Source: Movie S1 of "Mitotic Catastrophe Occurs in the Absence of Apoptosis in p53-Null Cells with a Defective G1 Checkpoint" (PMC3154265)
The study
The authors infect human cancer cell lines with UV-inactivated adeno-associated virus (AAV2), which sets off a DNA damage response without damaging the host genome, and test how cells with different checkpoint defects respond to it.

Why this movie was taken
To follow living infected cells directly, alongside assays on fixed cells. The cells are U2OSp53DD, a human osteosarcoma line expressing a dominant-negative p53, infected with UV-inactivated AAV; a separate movie shows untreated cells. It is a single-panel, greyscale transmitted-light time-lapse with no fluorescent marker; the legend says brightfield time-lapse, with phase contrast for infected cells, 20× objective. Imaging was 2 days post-infection, and the text gives one image every 5 min during 16 h. The file has 240 frames, which does not match that exactly, so the real time per frame is unsure. No clock or scale bar is visible in the frames supplied. The caption cites Figure 1d, but the time-lapse is in Figure 1e.

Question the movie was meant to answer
How do the shape, division and fate of infected cells change over many hours?

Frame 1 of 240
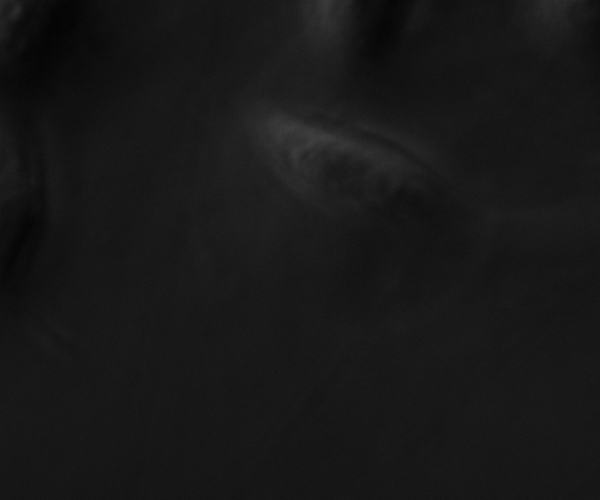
The central cell, a U2OS osteosarcoma cell, is attached and spread, most likely in interphase. Its body is a long spindle tapering at both ends, so its adhesions and actin cytoskeleton still hold it stretched on the substrate rather than rounded for mitosis or shrunken and blebbing as in apoptosis. The mottled interior is probably organelle-rich cytoplasm around a smoother, darker nucleus, though contrast is too faint to outline the nucleus or judge its chromatin. Parts of neighbouring cells lie at the margins, leaving it ample room to spread or divide.

UV-inactivated AAV2 brings in single-stranded DNA with hairpin ends. In other work this DNA resembles a stalled replication fork and activates ATR and Chk1, which restrain CDK1 and hold cells in G2 while the host chromosomes stay intact. Normally p53 sustains such an arrest, largely through p21. Here dominant-negative p53 joins the endogenous protein in inactive tetramers, so the brake depends mainly on ATR–Chk1 signalling and may not last.

Two days into infection, the test is whether such a cell stays arrested, divides normally, or enters a mitosis it cannot complete, and whether it then survives. One frame cannot tell an arrested G2 cell from a cycling one.

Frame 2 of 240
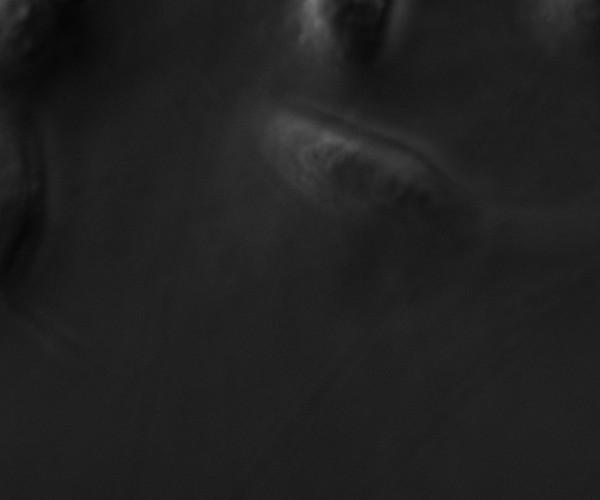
The central cell stays attached and in an interphase shape, with no rounding, furrow or blebbing, so it has neither entered mitosis nor begun to die over this one interval. Its edge facing the upper neighbour and the granular cytoplasm beside the smoother, probably nuclear, region look sharper, but the whole field is also about a third brighter, so a change of illumination or focus explains this better than remodelling.

The neighbour above shows more of its thick, textured body at the margin. It may have crept or shifted slightly, though the same optical change could contribute.

A faint, mottled zone beside the central cell, on the side away from the upper neighbour, could be thin lamella, and a slender process trails from its far end. The "spindle" described earlier may therefore be only the thick perinuclear part of a flatter, wider cell. The straight streaks crossing the field run through empty dish as well, so they are not part of the cell. A single quiet interval fits either a checkpoint-held G2 cell or ordinary interphase, which lasts many hours.

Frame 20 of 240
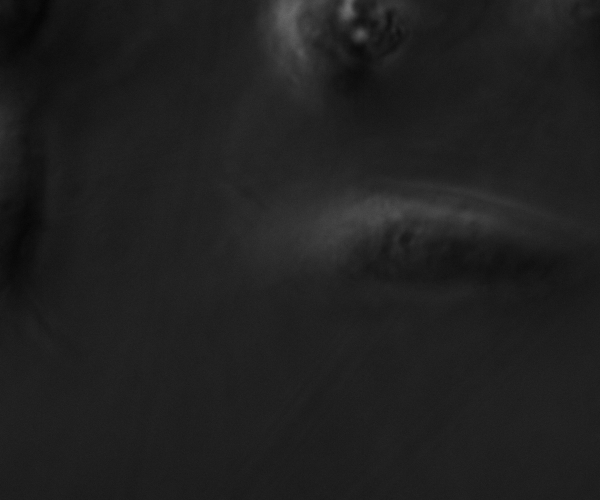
The central cell is migrating, so it still has working polarity, adhesion turnover and actomyosin contraction. Its thick body hardly shifts at first, then glides away from the upper neighbour and turns its long axis, while the left-hand neighbour stays almost in place, ruling out simple stage drift. It moves largely sideways behind a smooth, arched edge, which is probably a contractile rear or flank pulling in as thin lamella advances ahead, although no leading edge is clear. Contact repulsion from the neighbour could contribute, but no contact is visible. The cell stays elongated and does not round up or divide; interphase cells move this way with or without a G2 arrest.

The upper neighbour comes further into view as a thick, compact body with shifting refractile granules or vacuoles. This could reflect crawling, stress, partial rounding or early death; without blebbing or fragmentation, its fate is open. A faint arc between the two cells may be its thin lamella or a margin left by the departing cell.

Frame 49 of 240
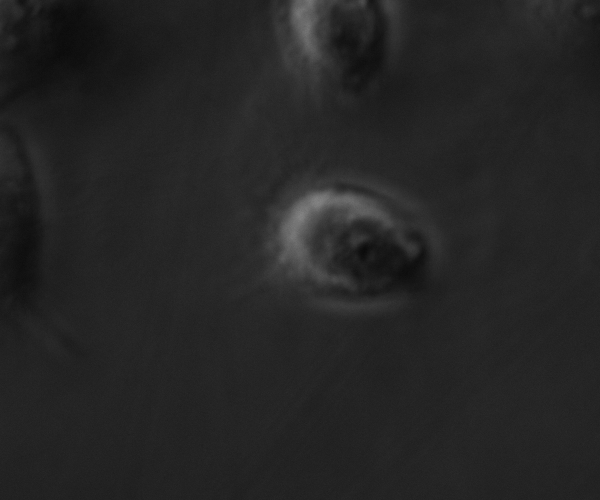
The central cell has pulled in its long tapered ends and become a thick, compact oval, most probably because it is entering mitosis. Until then it stays spread for over twenty frames with little net movement, so the earlier migration was not sustained. Its tail shortens a little from about frame 46, but at 48 the cell is still a long spindle; the collapse into an oval happens within the single interval to 49, about 4–5 min at the stated rates.

In other cells, rising CDK1–cyclin B activity dismantles focal adhesions while RhoA-driven actomyosin stiffens the cortex and osmotic pressure swells the body. So sudden a release suggests that the last adhesions gave way together under tension. The faint fringe around this cell could be retraction fibres. If this is mitosis, the ATR–Chk1 brake did not hold it in G2, or never engaged.

Early apoptosis also rounds cells. The small knob at one end could be a bleb or unretracted cytoplasm, and no metaphase plate or furrow is resolved.

The upper neighbour also becomes compact and gains a fine fringe at its margin, perhaps retraction fibres of its own rounding. The refractile cluster beside it slides off its flank and out of view between about frames 26 and 43, so that may be a large bleb, another cell or debris rather than its own vacuoles.

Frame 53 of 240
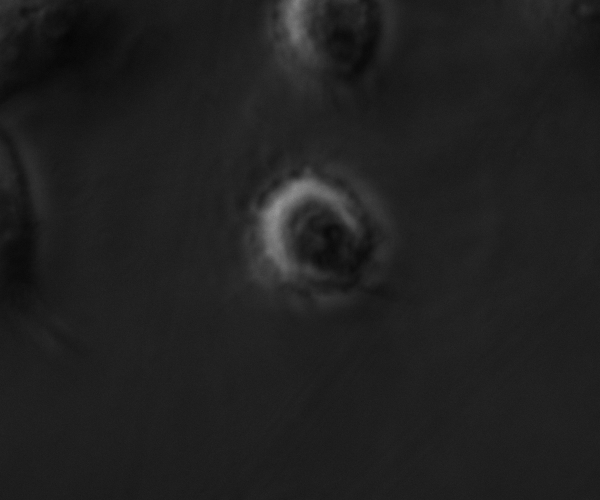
The central cell completes its rounding, going from an oval to a nearly circular body over four intervals, about 16–20 min at the stated rates. The end that carried the knob does most of the moving: the knob is gone within one frame and that side keeps drawing in, which suggests a last adherent tail pulled in by cortical contraction. A transient bleb could also vanish that fast, so this favours mitosis only modestly.

The smooth, continuous rim through most of the interval fits a tense actomyosin cortex, as in prometaphase. By the end the margin is more uneven, with small projections and a thin streak on the side that withdrew. These could be retraction fibres, which in other cells keep a mitotic cell anchored, or early small blebs. The dark, mottled interior shows no resolved chromosome plate, and no furrow has formed, so mitotic entry remains probable rather than shown.

The upper neighbour stays compact and intact, with little change.

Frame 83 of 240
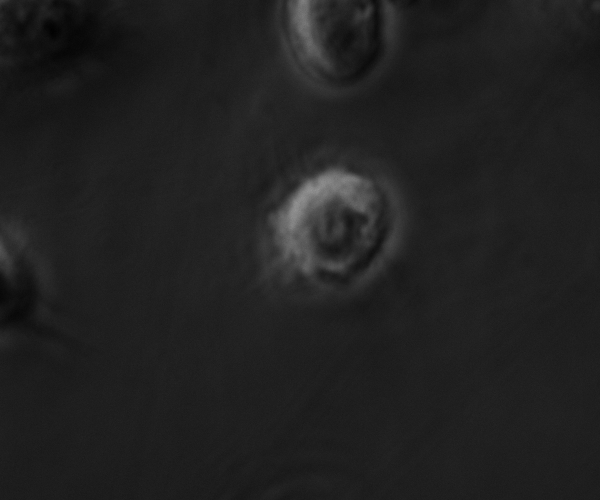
The central cell stays rounded without dividing, which now looks like a prolonged mitotic arrest. It has been round for about 34 frames, over two hours at the stated rates, whereas U2OS cells usually go from rounding to anaphase in about an hour or less; in the authors' untreated film a cell furrows only six or seven frames after rounding. Thin strands radiating toward the upper neighbour strengthen the retraction-fibre reading. A dark band inside the body at frames 55–65 becomes a compact ring with a pale centre by 73. A chromosome plate turning end-on would look like that, but so could a focus or lens effect of a round cell. If this is mitosis, unattached kinetochores are probably keeping the spindle checkpoint on and cyclin B high; damaged or multipolar spindles are one possible cause.

The cortex stays smooth for roughly the first twenty frames, then grows lumpy, and at the very last interval, from 82 to 83, frame-to-frame change in the cell about doubles. Blebs without a furrow fit a failing actomyosin cortex, from early apoptosis or disordered mitotic exit. The body has not fragmented, so death is not established.

The upper neighbour gradually becomes a smooth, sharply bounded oval, perhaps rounding for mitosis too. The left-hand cell withdraws its broad edge, leaving a trailing process, so it is retracting or migrating.

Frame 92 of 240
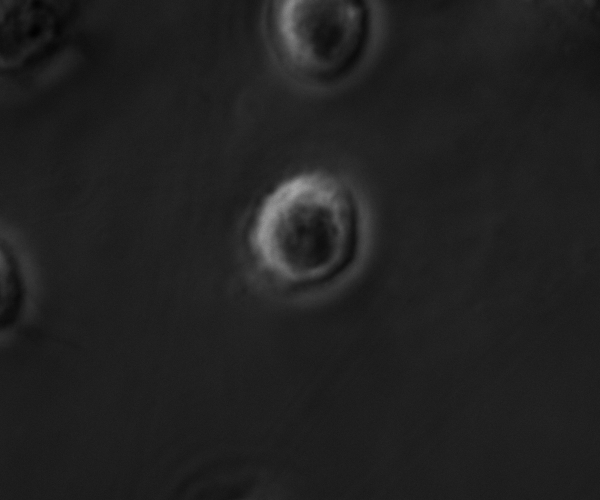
The central cell remains rounded without dividing, now about 43 frames after rounding began, or roughly three hours at the stated rates, so a prolonged mitotic arrest still fits best. Its whole body has begun to pulse: it is small and compact at frames 84, 87 and 90 and larger at 86, 88 and 91, while lumps change from frame to frame. A coarse bulge stands out on the side facing the upper neighbour at 91, and by 92 the outline is mostly smooth again. That reversibility argues against my earlier suggestion of a failing cortex. In other cells, blebs form where membrane detaches from a pressurised cortex, and actomyosin reassembles beneath them and pulls them back, so this cell probably still has ATP and contractile myosin. Strands still run from its far side, so it keeps some anchorage. Early apoptotic blebs can also retract, so death is not excluded.

The dark interior shifts between a ring-like and a mottled pattern without a resolvable plate. Focus could contribute, so chromosome arrangement stays unknown, and no furrow persists.

The upper neighbour remains smooth and rounded. The left-hand cell now shows a smoother, thicker margin and a fainter trailing process, so it may be rounding too.

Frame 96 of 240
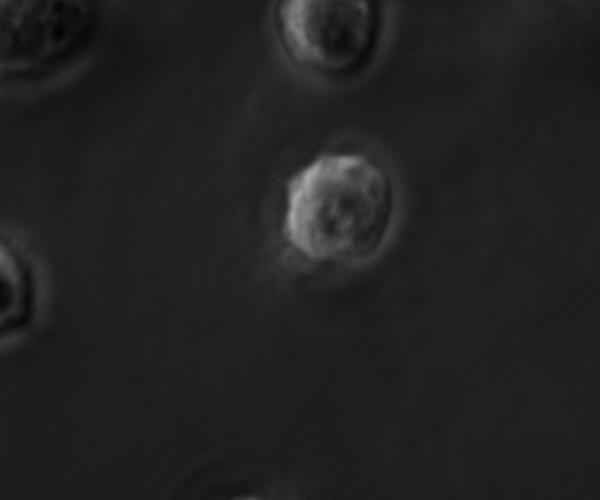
The central cell is still rounded and undivided about 47 frames after rounding, or three to four hours at the stated rates, but its cortex is now unstable enough to rock the whole body. The cell goes from round to a smooth, larger-looking oval at frame 94, leaning away from the upper neighbour. It then roughens and swings back, ending compact, faceted and displaced toward that neighbour by about a third of its diameter, well beyond the slight common shift of the other cells.

Uneven actomyosin tension is the likely cause: contraction on one side would push cytoplasm to the other until the imbalance reverses. The oval could suggest anaphase elongation, but it reverses within an interval or two and no furrow forms. Fine material trailing from the side the cell left could be retraction fibres or small blebs. Vigorous apoptotic blebbing can also rock cells, so a weakening mitotic arrest and early death both remain possible.

The upper and left-hand neighbours stay smooth and rounded, without this agitation.

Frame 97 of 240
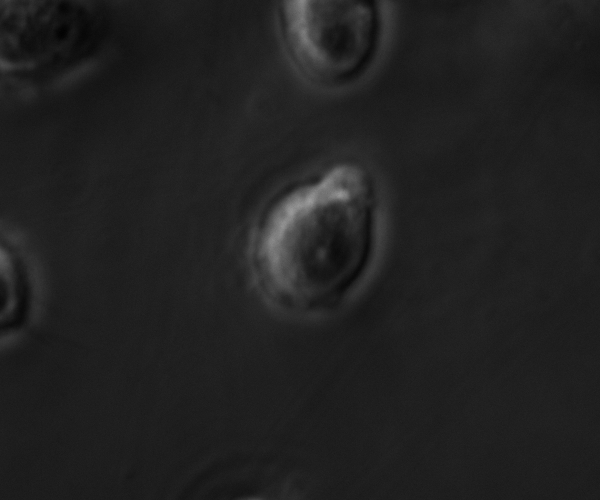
The central cell's cortical instability has reversed again: within one interval, most of its body surges back away from the upper neighbour into a smooth, rounded bulge, leaving a small, rough lobe at the near end. The neighbours barely move, so the swing belongs to this cell. The likeliest mechanism is actomyosin contracting around the near end and squeezing cytoplasm into the softer far side. In other cells, such imbalances can set up shape oscillations, with material pushed back and forth; the lean at frame 94, the return by frame 96 and this swing fit that, although sampling every few minutes could hide faster cycles.

The shoulder between lobe and body could be a misplaced, lopsided furrow from a faulty mitotic exit, but it indents mainly one side and may be only the base of a large bleb. The darker interior stays with the larger part, with no separated chromosome masses resolved. Division is therefore not shown, and apoptotic blebbing remains possible, though the body has not fragmented.

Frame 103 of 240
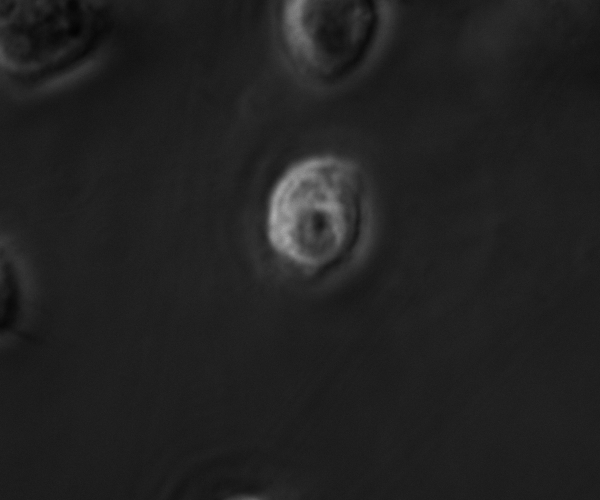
The central cell is cycling between contracted and extended shapes, so its cortex is still contractile but no longer keeps tension even. It tightens by frame 98, opens into two rough lobes at 99, then alternates between a teardrop at 100 and 102 and a compact round body at 101 and 103. The body repeatedly extends away from the upper neighbour from a tapered near end, which could be an anchored or stiffer region. Actomyosin probably squeezes cytoplasm into a softer side until cortex rebuilds there and pulls it back; the compact body may also be taller, so its smaller outline need not mean volume loss.

The cleft at 99 disappears by the next frame, weakening the faulty-furrow idea raised at frame 97. The cell remains undivided about 54 frames after rounding, roughly four hours. Such persistent, energy-demanding motion fits failing mitotic control or caspase-activated ROCK driving apoptotic blebbing, and the latter now deserves more weight, although no fragments have separated. The upper neighbour stays smooth and calm.

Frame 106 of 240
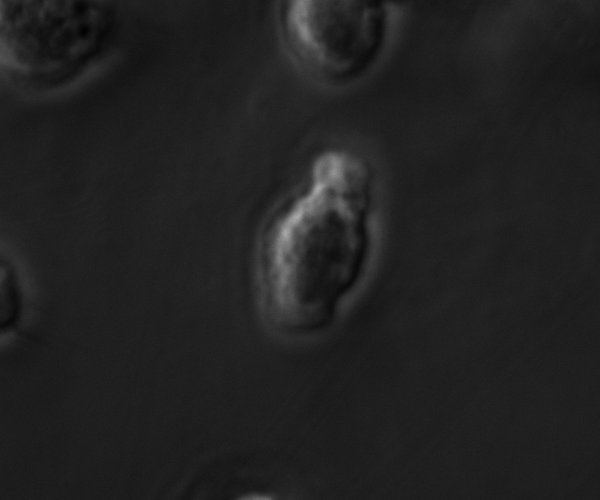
The central cell's shape oscillation continues and deepens: it extends at frame 104, contracts at 105 and extends further at 106. Stretched and compact forms have alternated almost frame by frame since 100, so a full cycle may take about two intervals, 8–10 minutes, although sparse sampling could disguise a faster rhythm.

At 106 both ends bulge: a necked knob toward the upper neighbour and a smooth, pale cap at the far end. Pressure from a contracting middle is probably inflating weak cortex at both poles, so squeezing from the near end alone, as I proposed earlier, is too simple. Ragged material where the far side withdrew at 105 could be folded membrane, small blebs or retraction fibres.

The darker interior stays in one central body, with no separated chromosome masses, so the neck looks more like a bleb base than cytokinesis. Abortive mitotic exit and apoptotic blebbing both still fit; full recoil at 105 shows contractility persists. The upper neighbour remains rounded and comparatively calm.

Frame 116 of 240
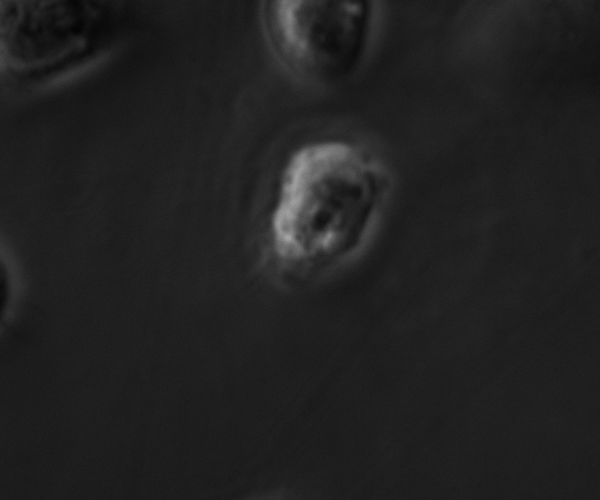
The central cell is still rocking between compact and extended shapes, so it retains contractile energy about 67 frames after rounding, some four and a half to five and a half hours. The knob and far cap seen at 106 are gone by 108, when the body has pulled toward the upper neighbour and left ragged material behind. It then swings to the far side at 109, 112 and 115 and back at 110–111, 113–114 and 116. The rhythm seen at 106 therefore continues, but a cycle now takes about three intervals, 12–15 min, instead of two. Such regularity suggests a cortical oscillator: tension builds at one end, squeezes cytoplasm to the other, and reverses as actomyosin reassembles there. Sampling this sparse could still disguise a faster beat.

The two-lobed waist at 111 vanishes by 112, again resembling a bleb base rather than a cytokinetic furrow. After 109 the surface stays rough and the interior looks coarser, perhaps from folded membrane, small blebs or vacuoles; the dark central spot in compact shapes could be an optical effect of thickness, so it is not evidence of condensed chromatin. Apoptotic blebbing and disordered mitotic exit both still fit, and no fragment has separated. The upper neighbour keeps its smooth outline.

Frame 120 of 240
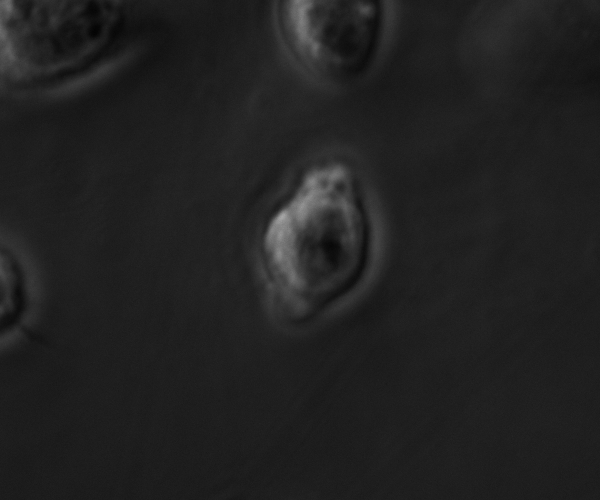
The central cell is still driving its contents from end to end, and the smooth and rough surfaces now trade places as it does so. It stretches at frame 117 and recoils into an oval at 118. By 119 a smooth dome fills the end toward the upper neighbour while the far end lies ragged. One interval later the far part is full and smooth-edged, and the near end has shrunk to a rough knob. The roughness appears on whichever end has emptied, so it is probably crumpled membrane over contracted cortex. Retraction fibres, which I offered earlier for the ragged material, now explain less of it, and a permanently anchored near end looks less likely.

Refilling within minutes implies that actomyosin still contracts and the membrane still holds pressure, about five to six hours after rounding. The dark oval at 118 and the small dark spots at 119 and 120 could be chromatin, vacuoles or thickness effects. No furrow persists and nothing detaches, so disordered mitotic exit and apoptotic blebbing remain unresolved. The neighbours stay comparatively calm.

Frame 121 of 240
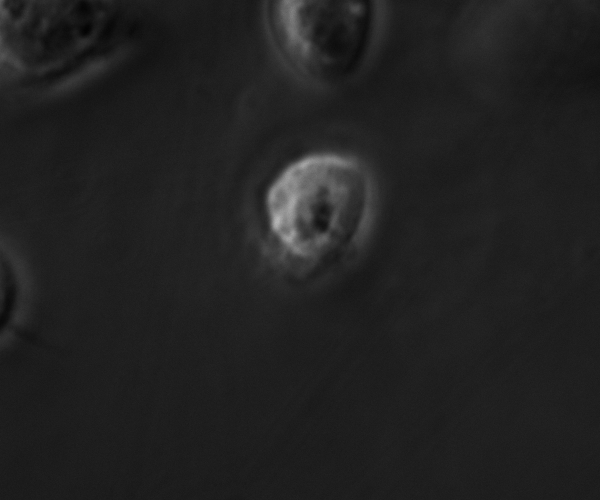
The central cell has reversed its contents again within one interval. The rough knob that faced the upper neighbour at frame 120 is now a broad, smooth dome, while the far part, then full and smooth-edged, has emptied to a faint, ragged fringe. This repeats the arrangement at 119 and supports the idea that roughness follows the emptied end. Actomyosin probably closed around the far side and drove cytoplasm into the softer near cortex, so neither end is fixed as the stiff one. The neighbours make only a slight common shift.

The dark central spot travels with the body and looks sharper and lobed. Because it is present in both the stretched and compact shapes, cell thickness alone, which I favoured at 116, explains it less well. Clumped chromatin or a vacuole is possible, but without a DNA marker neither can be chosen. The smooth refilling argues against lost membrane integrity. No furrow forms and no fragment clearly separates, so faulty mitotic exit and apoptotic blebbing both remain open.

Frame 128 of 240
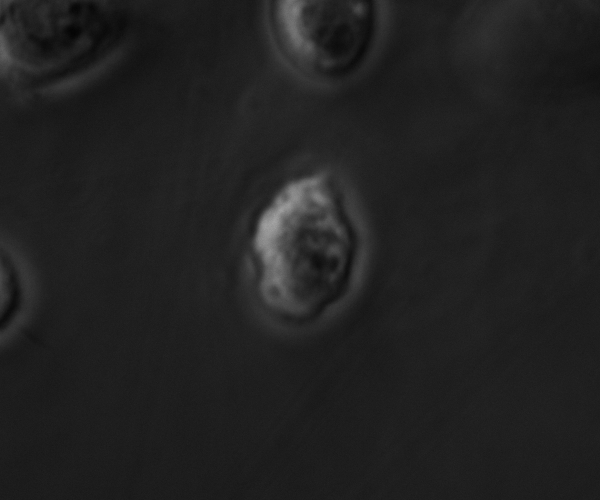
The central cell keeps rocking at much the same tempo. The body refills its emptied far part by frame 122, leaving the near end wrinkled, and is stretched at 123. By 124 it has drawn up into a shorter body with a smooth dome facing the upper neighbour, extends again at 125, snaps into a compact ball at 126 and stretches out at 127 and 128. Two full recoils in six intervals match the earlier two-to-three-interval cycle, so actomyosin can still gather the whole cell roughly five to six and a half hours after rounding, and neither its energy supply nor its contractile rhythm is visibly failing.

By 128 the outline is lumpy rather than a smooth dome, with small bulges along both flanks, perhaps because the cortex is yielding at many weak points instead of mainly at the two ends. No flat lamella spreads from it, so it is not re-attaching as a cell that has slipped out of mitosis would.

The single lobed dark spot at 121 appears as two or more at 126 and as a diffuse mottled area when stretched, so one stable chromatin mass is less likely; vacuoles or several chromatin clumps are possible. No furrow forms and nothing detaches, so the fate stays open. The neighbours remain comparatively calm.

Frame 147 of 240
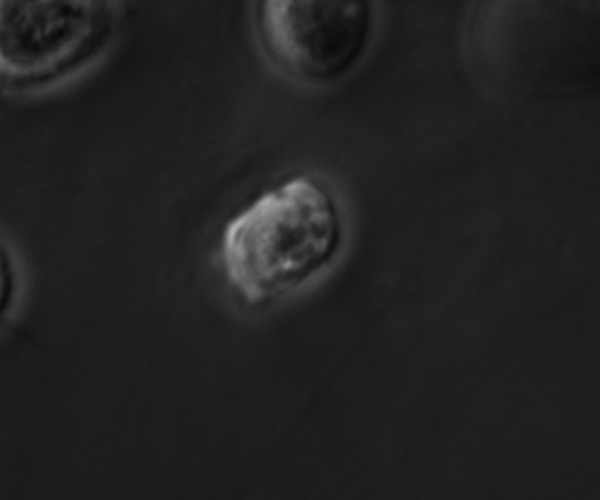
The central cell remains round-bodied and undivided about 98 frames after rounding, some six and a half to eight hours, but its contractions are becoming local. It is still compact at frames 129, 132 and 134 and stretched between, then the end-to-end swings shrink to about half their earlier size and small protrusions come and go instead. Flaps fold along one flank at 135, a ragged lobe juts toward the upper neighbour at 137 and is mostly reabsorbed by 139, and a fuller, paler extension forms there at 141. The cortex may now be rupturing in patches, so pressure escapes through blebs before the whole body can be displaced.

At 137 and 141 the dark clumps stay in the rounded main body while the extension looks largely free of them, as expected if pressure drives fluid cytoplasm into a bleb and leaves bulkier contents behind. The clumps could be condensed chromatin or vacuoles.

A small knob stands beside the far end at 141 and again at 144, and is no longer distinct by 147; it could have been reabsorbed or shed. The body is now angular and tilted, perhaps from uneven tension or early shrinkage. Without a furrow or clear fragmentation, apoptosis and disordered mitotic exit both remain possible. The neighbours stay rounded and calmer.

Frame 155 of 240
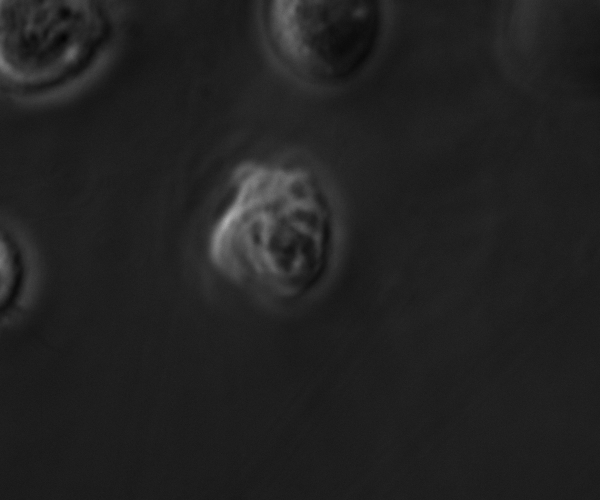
The central cell's cortex keeps failing and recovering at changing sites, so its shape swings no longer follow one end-to-end axis. It bulges from its left flank at frame 148, carries a ragged lobe on the side away from the upper neighbour at 150, and gathers into a nearly smooth ball by 152, with a small knob facing that neighbour. It then swells toward the neighbour at 154, and by 155 broad, folded lobes cover that side and the left flank. Local cortical weakening, followed by actomyosin repair, probably moves from place to place.

The return to a full, smooth ball argues against the early shrinkage I suggested at 147. The darkest clumps stay mostly in the rounded part opposite the largest lobes, again consistent with fluid cytoplasm filling blebs; chromatin or vacuoles remain possible.

About seven to nine hours after rounding, the cell has neither divided nor clearly fragmented. Prolonged blebbing without re-spreading fits a slow death from failed mitosis, but disordered mitotic exit remains possible. The upper neighbour stays smooth and calm.

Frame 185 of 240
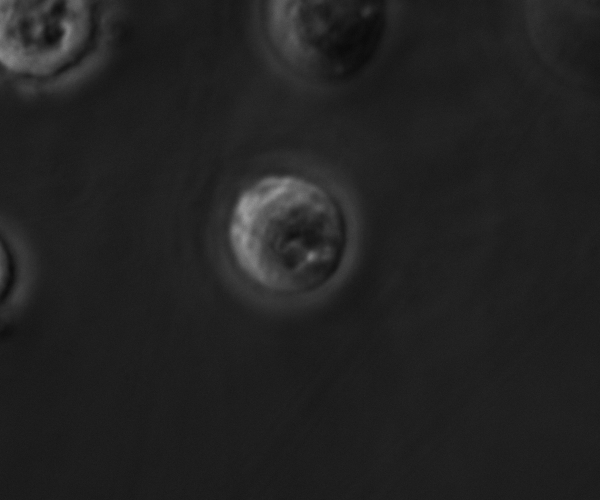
The central cell's violent cortical motion stops, and by the end it is a smooth, nearly still ball. At frame 158 a large lobe on the far side, separated by a waist, takes in part of the dark contents; it looks like a furrow, but the lobe is withdrawn by 159, so it is not a division. Two narrow-necked knobs appear at 160. From 163 to 175 a stalked bleb on the flank away from the darkest contents repeatedly forms and is lost: present at 163, 165, 167 and 169, gone at 164, 168 and 170, back from 171. Weakness therefore recurs in one region rather than roaming, as I suggested at 155. At 167 the bleb looks detached, though a thin stalk could be out of focus.

Movement is still strong at 170, then falls to a few per cent of its peak rhythm within about eight intervals, 30–40 min: the last bleb flattens by 178 and a bright granule keeps its place among the dark clumps to 185. So rapid a stop, of both cortex and internal stirring, suggests that contraction lost its power or its drive; falling ATP late in death is a likely cause. A restabilised cortex in a still-living, arrested cell would look similar, and the persistent bright fringe argues against gross lysis.

Some nine to eleven hours after rounding, the cell has neither divided nor re-spread, so failed mitosis leading to death gains weight without being proved. The upper neighbour stays rounded and calm. The upper left cell, now round, puts out small blebs on one flank from about 178.

